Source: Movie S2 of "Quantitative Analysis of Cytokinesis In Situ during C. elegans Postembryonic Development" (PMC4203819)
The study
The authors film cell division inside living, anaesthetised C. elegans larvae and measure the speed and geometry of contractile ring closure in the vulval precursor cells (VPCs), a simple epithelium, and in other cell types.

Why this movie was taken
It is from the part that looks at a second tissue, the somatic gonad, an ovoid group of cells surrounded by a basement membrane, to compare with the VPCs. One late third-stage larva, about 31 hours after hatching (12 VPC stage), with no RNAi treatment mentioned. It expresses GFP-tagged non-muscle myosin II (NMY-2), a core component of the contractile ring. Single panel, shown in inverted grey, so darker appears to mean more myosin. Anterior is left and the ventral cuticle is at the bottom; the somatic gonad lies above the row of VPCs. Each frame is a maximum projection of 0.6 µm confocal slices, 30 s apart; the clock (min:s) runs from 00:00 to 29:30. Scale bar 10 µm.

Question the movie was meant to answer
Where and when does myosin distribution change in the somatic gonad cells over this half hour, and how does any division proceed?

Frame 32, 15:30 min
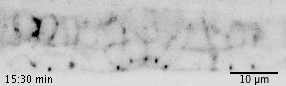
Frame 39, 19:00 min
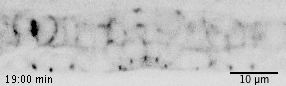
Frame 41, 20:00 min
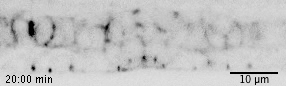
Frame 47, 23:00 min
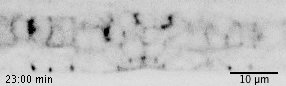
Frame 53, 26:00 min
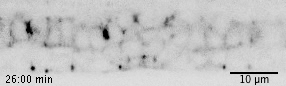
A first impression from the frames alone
Gonad furrow myosin stays as a dense long plate instead of collapsing to a point. Seen: after its patches join by 15:30, the anteriormost band is still about 2.5 µm long at 29:30. The second is about 2 µm long, 9 min after joining. VPC myosin becomes compact within a few minutes. Inference: gonad cells may have a slow terminal phase, a wide and persistent intercellular bridge, or myosin retained along the new sister contact. Crowding, ring tilt or larger cell size could also explain it.

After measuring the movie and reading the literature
Two gonad myosin bars shrink slowly, not fixed
In one worm, two of four dividing gonad cells kept a bright myosin bar 2 µm or longer for 9-14 minutes after the furrow edges met, but both bars were still shrinking, their size is exaggerated by display saturation, and a third gonad cell compacted much like the vulval cells.

What could not be tested comes first: this is a flat projection with no membrane or midbody marker, so it cannot show whether the opening between daughter cells is closed inside the bar. The only other movie crops out the gonad. Everything about the gonad rests on four cells in one worm.

A dividing cell tightens a myosin ring. Seen edge-on, the ring is two patches that approach, meet as a bar and shrink to a spot. The first reader saw gonad bars stay long while vulval cells reached a spot.

Two of four gonad cells do show long bars. The anteriormost (G1) is about 2.5 µm at the end, 14 min after its patches met; the second (G2) is about 2.1 µm after 8-9 min. Two of three vulval rings in this movie are 1.0-1.3 µm within 2-4 min, and six of six in Movie S1 become compact foci. The third vulval ring here stays diffuse and dims.

But both bars keep shrinking, from 4.1 and 3.5 µm, and lose signal. A third gonad cell compacts to about 1.25 µm; the fourth is too oblique to judge. So 'stays as a plate' fails, and it is not a rule for gonad cells.

Two effects inflate the contrast. The bars are clipped to black, adding about 0.3-0.6 µm; a clipped point would read only 0.8 µm, so the bars are not created by clipping. Over-driving a vulval focus brings it close to G2's length, not G1's. Gonad rings also start larger: divided by initial separation, G2 falls within the vulval range and only G1 exceeds it, narrowly at one contour. That test is itself biased, because vulval spots are near the blur limit.

The source paper already reports slower gonad closure in 29 cells. Its Figure 5C shows the two bars without comment. Its mean speed curve, integrated by eye, implies closure about 6 min after halfway, which G1 outlasts; slow closure alone therefore explains G1 poorly. NMY-2 remaining on the midbody ring after furrowing is known in embryos.

My reading is slow closure of large bright rings plus some leftover myosin, exaggerated by display (65%). Myosin kept on the new contact (20%), display alone (10%) and a stable bridge (5%) remain. What is left as new is small: G1's long tail, one cell. Searches found no description of this gonad phase in openly licensed papers, which is weak evidence. An end-on view of the original stack would settle it.

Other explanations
1. Ring already closed; myosin retained on the new daughter-daughter contact. Seen for: G1 outlasts the paper's mean closure time. Against: 2 of 2 bars contract instead of following the contact. Untested: membrane. About 0.2.
2. Stable wide bridge or arrested ring, as in germ cells. For: G1's duration. Against: shortening and dimming in 2 of 2 bars; G3 compacts; the paper calls these somatic gonad cells. Untested: cytoplasmic exchange. About 0.05.
3. Display or projection artefact alone (clipping, tilt, neighbours). For: clipping is real; G2's size-divided length equals the VPCs'. Against: a clipped point reads 0.8 µm, and unclipped G3 also passes through a bar of about 2 µm. Untested: tilt. About 0.1.

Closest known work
PMC4203819 (opened, source; nearest): same worm; slower gonad closure measured. Left as new: only that 2 of 4 edge-on bars remain visible for 9-14 min after joining while shrinking.
PMC6983721 (passages read): NMY-2 stays on the midbody ring after furrowing in C. elegans embryos; in E8-E16 gut, internalised at 545±179 s. Same: NMY-2 outlasting ingression, tissue-specific late cytokinesis. Differs: embryo, midbody ring, no larval gonad.
PMC6467243 (passages read): germ-cell cytokinesis with NMY-2::GFP, 482 s from anaphase onset to 80% ingression. Differs: germline.
PMC6056237, PMC9669650 (not opened; abstracts): germline bridges.

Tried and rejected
Could not be run: end-on reconstruction, membrane or midbody marking, bridge diameter, exchange, a second gonad worm.
Came out against the claim: size-divided length puts G2 within the VPC range and narrows G1's excess; G3 compacts; both bars keep shrinking; clipping inflates G1/G2; one of three VPC rings in this movie does not sharpen.
Set aside: fixed-threshold lengths, biased by brightness; the clip-aware fit at face value, since it reads long bars short and gives G1 a non-monotonic course (2.1 to 2.7 to 2.2 µm); G4, too oblique. Over-driving VPCa 2-3x lengthens its thresholded focus to 1.0-1.7 µm at 20-26 min (1.9-2.1 µm at 10 min, before it compacts), less than G1 but close to G2.

